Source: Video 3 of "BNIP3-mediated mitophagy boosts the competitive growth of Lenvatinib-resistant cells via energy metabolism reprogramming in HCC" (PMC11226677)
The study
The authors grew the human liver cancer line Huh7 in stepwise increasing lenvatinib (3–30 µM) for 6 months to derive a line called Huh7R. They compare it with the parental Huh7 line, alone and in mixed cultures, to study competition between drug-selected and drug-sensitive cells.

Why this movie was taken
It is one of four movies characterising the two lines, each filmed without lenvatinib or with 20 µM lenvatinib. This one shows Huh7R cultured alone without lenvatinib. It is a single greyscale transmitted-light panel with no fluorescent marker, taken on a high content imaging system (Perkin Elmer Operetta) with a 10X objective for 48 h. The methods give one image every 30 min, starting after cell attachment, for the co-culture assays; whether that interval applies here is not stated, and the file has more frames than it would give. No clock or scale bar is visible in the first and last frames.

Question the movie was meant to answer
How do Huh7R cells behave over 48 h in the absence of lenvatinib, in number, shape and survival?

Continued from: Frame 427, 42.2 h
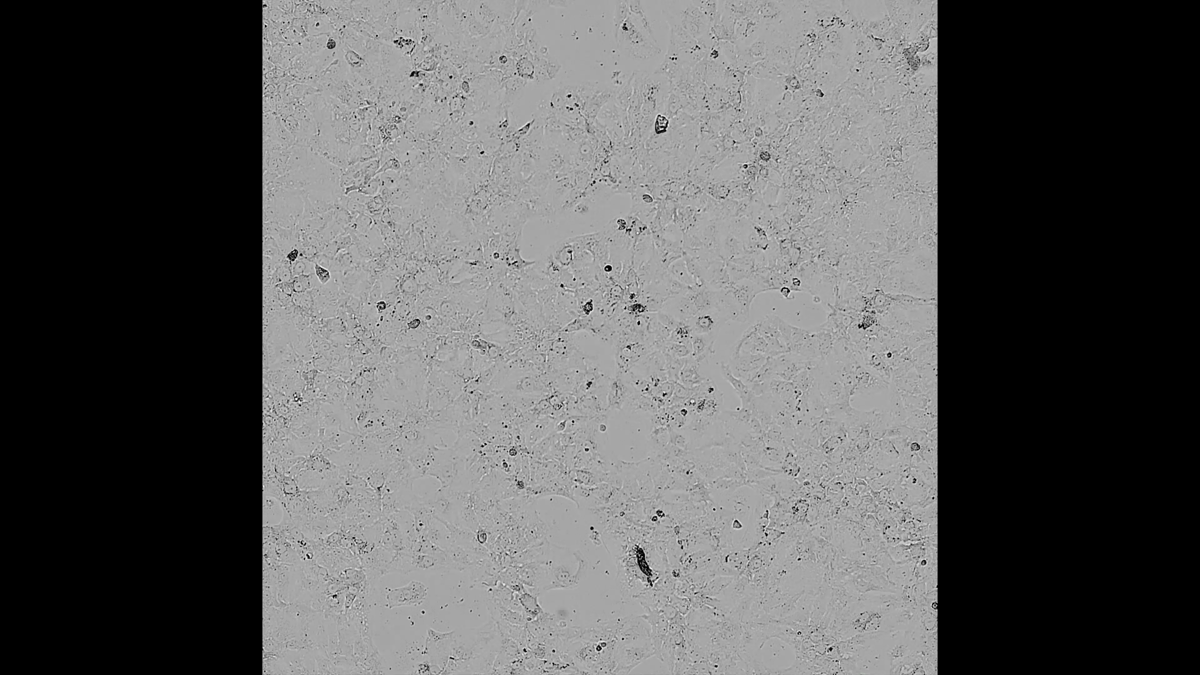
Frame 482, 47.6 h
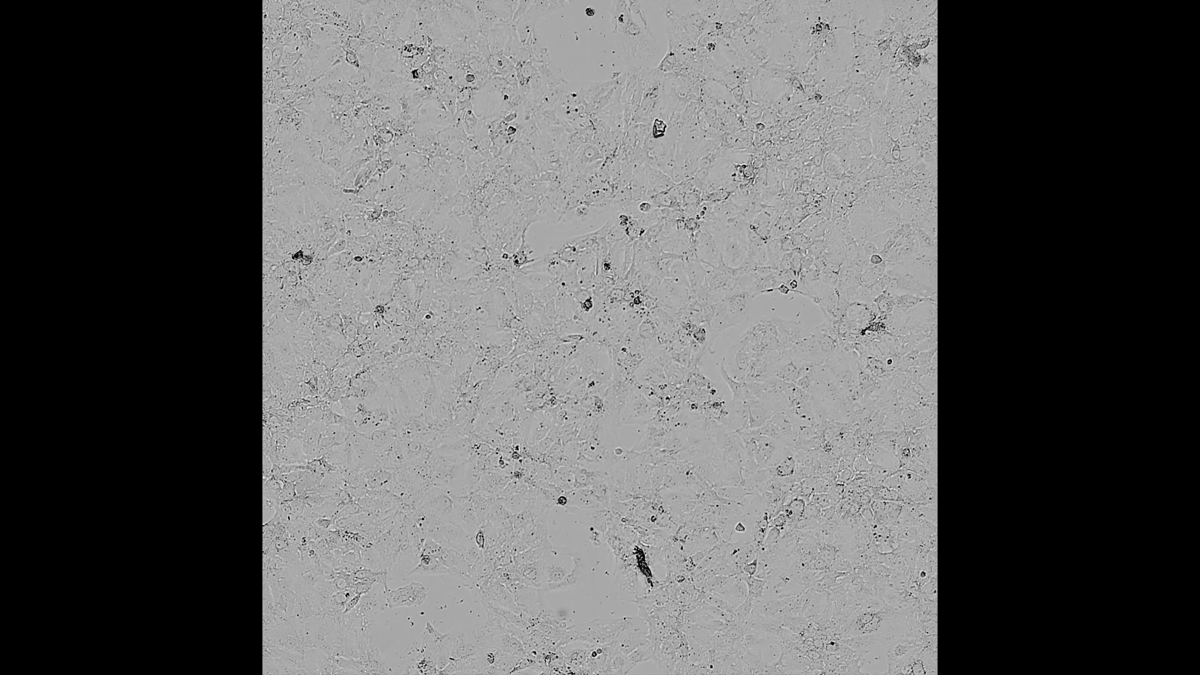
Huh7R cells end the movie as a nearly continuous, still remodelling epithelial sheet without lenvatinib. The central gap narrows to a slender remnant, the small clearing below the central island closes, and the next gap down shrinks, while the right-hand and lower-left gaps persist. Lamellar spreading and new junctions probably close them, with division adding cells.

Left of the central island, a spindle cell rounds by 43.1 h, is a compact dark body at 43.9 h and is flat or gone by 44.9 h; mitosis or temporary contraction fits, but no cleavage is seen. Near the left edge, two spiky cells become round, then leave one dark clump from 46.7 h, which suggests death. The island's dark, irregular mass and its paired granular bodies never re-spread, strengthening that reading there. Dark bodies appear above and within the island at single time points, probably drifting dead cells.

Over the recording, drug-free Huh7R survives and expands with continuing loss, but without a parental comparison this cannot measure any cost of resistance.

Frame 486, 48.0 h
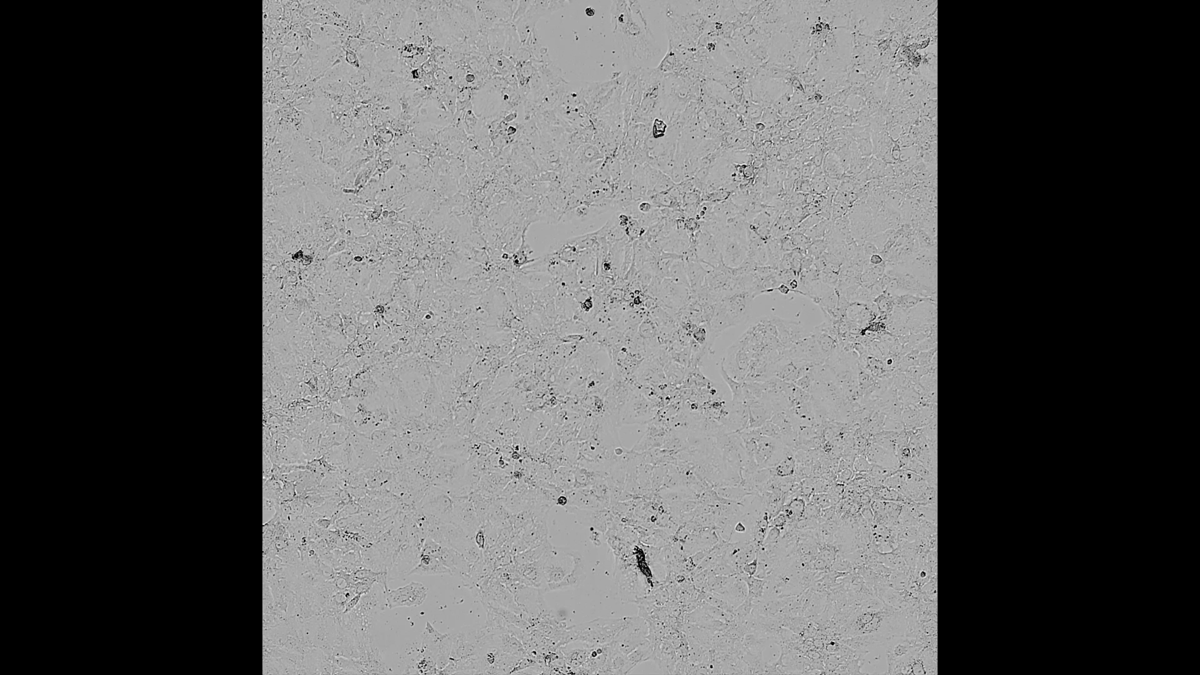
The Huh7R population shows no visible change in these last frames: no cell rounds, divides, spreads or detaches, and even the fine processes and loose particles stay in place. Living cells in this sheet have changed shape at nearly every real update, so this is almost certainly the final exposure held on screen, not growth arrest at near-confluence.

The last cells in transition therefore keep open fates. The spiky cell at the tip of the central gap's remnant could be contracting temporarily or dying, and the round cells still on the sheets could be mitotic or poorly attached. The dark clump near the left edge also gets no further test, so its death remains probable only. The end state stands as described at 47.6 h: a mostly continuous drug-free sheet with a few open gaps and scattered probable dead cells.

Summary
Huh7R cells, without lenvatinib, build an epithelial sheet by attaching, spreading on actin-driven protrusions, joining neighbours and dividing, while some cells are lost. At 0 h they are sparse, many still spreading. From about 1.6 h some round cells become pairs, and round-to-pair-to-flat sequences at 1.6–2.6 h and 4.6–7.5 h support division. Islands meet by 7.5 h and fill internal holes by 19.6 h. Between 21.5 and 21.9 h coverage jumps too far for half an hour, and the companion parental film breaks at the same update, so imaging probably paused and later labels may understate true age.

From 21.9 h gaps close gradually to the end: bare substrate falls from about 17% of the field to 9% at 36 h and 4% at 48 h, when the sheet is nearly continuous. Fragmenting cells, dark spherules and persistent dark bodies at 14.5, 27.3, 33.7 and 46.7 h suggest continuing apoptosis. Integrin, cadherin and actomyosin roles are inferred from other epithelia; nothing here labels them.

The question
The movie answers this partly. Number: division-like sequences and growing coverage (bare substrate about 27% at 0 h, 24% at 21.5 h, 4% at 48 h) show that drug-free Huh7R expands, but spreading also adds area, cells were not counted, and the 21.5–21.9 h jump prevents an overall growth rate. Shape: cells go from separate, compact, spiky or polygonal forms to broad, flat cells in a sheet, clear by 23.9 h. Survival: most of the population persists to 48.0 h, with scattered probable deaths and no collapse, but no death marker confirms them. In the companion film of drug-free parental Huh7, bare substrate measured the same way falls faster before the break (about 38% to 22%). That is one field each, at different starting densities, so it only hints at slower Huh7R expansion; counts in replicate wells are needed to show whether resistance is costly.

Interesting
First, some round cells stay undivided for hours, and some pairs never flatten (9.5–13.6 h, 37–42 h); one cell that rounded by 26.9 h stays compact to the end. Mitotic arrest, failed division or death could explain this. I am confident of the persistence, not the cause. H2B-fluorescent imaging with a caspase-3/7 reporter, alongside parental Huh7, would separate them.

Second, dark, compact shapes do not reveal fate: one dark, blebbing cell divided (4.6–7.5 h), others flattened without visible cleavage (25.3–27.2 h), and one contracted cell broke into spherules (25.8–27.3 h). Reversible actomyosin contraction, unresolved mitosis and apoptosis probably all occur; I am moderately confident that some is not division. Faster imaging with actin and nuclear labels, with and without ROCK inhibition, would test it.

Third, cells look larger and flatter at 48 h than at 7.5 h, and a compact, round-edged island on the right stays recognisable from 23.9 h although the bare arc around it shrinks by about two thirds. Hypertrophy, polyploidy or subclones are possible; confidence is low, since contrast changed at the jump. Segmentation, DNA content and clonal barcoding would help.

